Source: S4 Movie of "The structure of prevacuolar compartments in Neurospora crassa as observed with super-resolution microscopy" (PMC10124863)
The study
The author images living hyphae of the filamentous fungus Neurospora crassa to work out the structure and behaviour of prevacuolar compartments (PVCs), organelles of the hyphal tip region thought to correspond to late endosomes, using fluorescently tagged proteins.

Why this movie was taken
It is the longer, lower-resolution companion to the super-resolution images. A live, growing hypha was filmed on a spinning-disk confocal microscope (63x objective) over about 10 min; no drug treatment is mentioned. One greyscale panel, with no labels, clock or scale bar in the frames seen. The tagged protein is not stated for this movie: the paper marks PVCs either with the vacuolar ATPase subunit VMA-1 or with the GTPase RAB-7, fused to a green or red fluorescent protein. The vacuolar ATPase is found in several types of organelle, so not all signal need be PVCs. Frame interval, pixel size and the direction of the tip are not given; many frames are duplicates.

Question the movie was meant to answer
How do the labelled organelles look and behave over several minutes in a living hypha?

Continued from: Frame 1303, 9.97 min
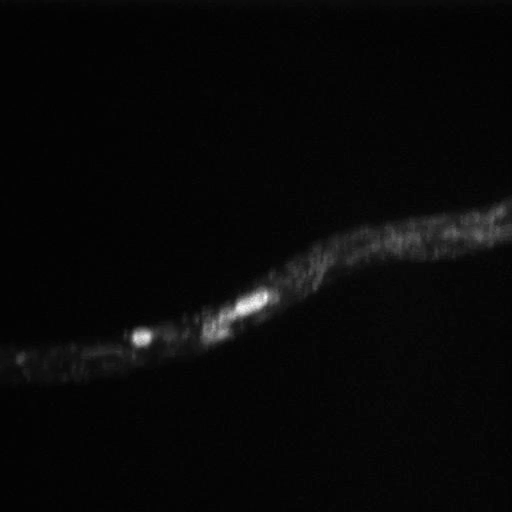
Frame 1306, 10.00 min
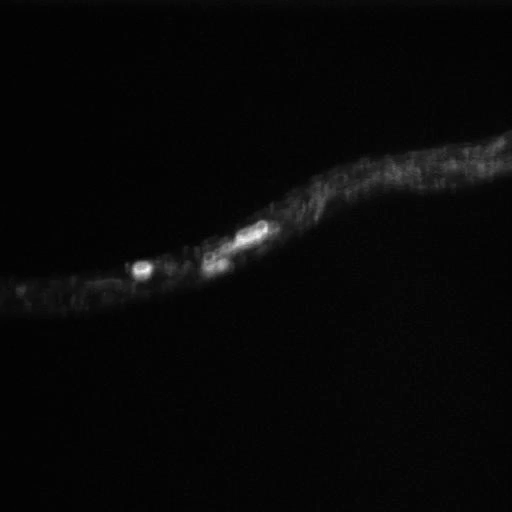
The organelle series keeps its order and spacing over these two seconds. The oval, ring cluster, capsule and faint body far ahead shift sideways together with the hypha's outline, so the field is still being re-aimed and any tipward flow is too small to see.

As the smearing eases, labelled membrane separates from lumen again. At least one small ring and a brighter body beside it reappear in the cluster, so its members had not all merged during the blur. An elongated profile links them to the capsule's front, fitting the docked chain seen before, though a shared lumen can't be tested.

At the capsule's rear end, a small rounded lumen now seems partly set off from the rest. This could be a constriction, an internal vesicle or an overlapping neighbour, but residual smear may also create it. The dimmer body still sits behind it, so prolonged docking remains the best reading there.

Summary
The hypha arranges labelled endomembranes in zones: a tubular network, probably vacuolar, in older cytoplasm; then large compartments with marker at the membrane and a dim lumen, the PVC candidates; then small scattered bodies toward the presumed tip. The full gradient fits one view at 4.26 min. Compartments and network both move in that direction in every stretch where the field is still. From 4.26 to 8.39 min the capsule and the isolated oval each travel four to five capsule lengths, at about one hyphal width per minute, while specks outside the cell stay put. Before 4.1 min the network drifts faster than the compartments, up to about twice as fast farther back; later its speed varies along the hypha. This fits bulk flow toward a growing tip, with differences from drag, remodelling or motors, although no tip is seen. Compartments also deform: the capsule is bean-shaped at 4.26 min, multilobed at 8.03 and a smooth rod at 8.33. Neighbours stay docked for long periods, and no fusion is clearly seen. The network rearranges within seconds. Shifts around 1.4, 4.1–4.3 and 9.7–10.0 min are re-aiming of the field.

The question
The movie answers this partly. Labelled compartments look like flexible rings, ovals and capsules with a dim lumen (0.00, 3.74, 4.26 min). They persist for minutes, change shape, cluster, and move together in one direction while keeping their order (4.26–8.39 min; oval and capsule are still similarly spaced at 10.00). The tubular network behind them drifts the same way and is far more changeable. The movie does not settle whether they fuse or divide, because one focal plane cannot separate these from overlap, tilt or focus loss. Nor does it establish that the large bodies are PVCs rather than vacuoles, since the marker and tip are unknown. The frames at 9.95–10.00 min are too smeared to help with fine structure.

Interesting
1. The oval and capsule keep nearly the same separation from 4.26 to 10.00 min, while the network behind them moves at other speeds. Flow may carry the zones without mixing them, but speeds that differ along a hypha of nearly even width suggest more than simple plug flow: membrane may bunch up or cytoplasm may slip past it. Confidence is high for the spacing and the shared direction, moderate for the mechanism. Test: track inert particles alongside compartments and tubules, with and without microtubule depolymerization or changed turgor.

2. Compartments touch for long periods without visible merging: the paired rings around 6.8–8.0 min, and the capsule's rear neighbour from about 8.6 min. The pair that seems to join between 2.49 and 3.11 min leaves a separate rimmed body at the capsule's rear until about 3.5 min, so it may also be docking seen from changing angles. Fusion may be limited after docking. Confidence is moderate for docking, low for any fusion. Test: fast volumetric imaging with a photoactivated lumen marker, in RAB-7 or HOPS tethering mutants.

3. Network behind the capsule appears as fragments by 6.78 min, then as long tubules by 8.03. Tubules may break and reconnect reversibly. Confidence is low because focus could explain it. Test: rapid z-stacks, with photobleaching to measure continuity.

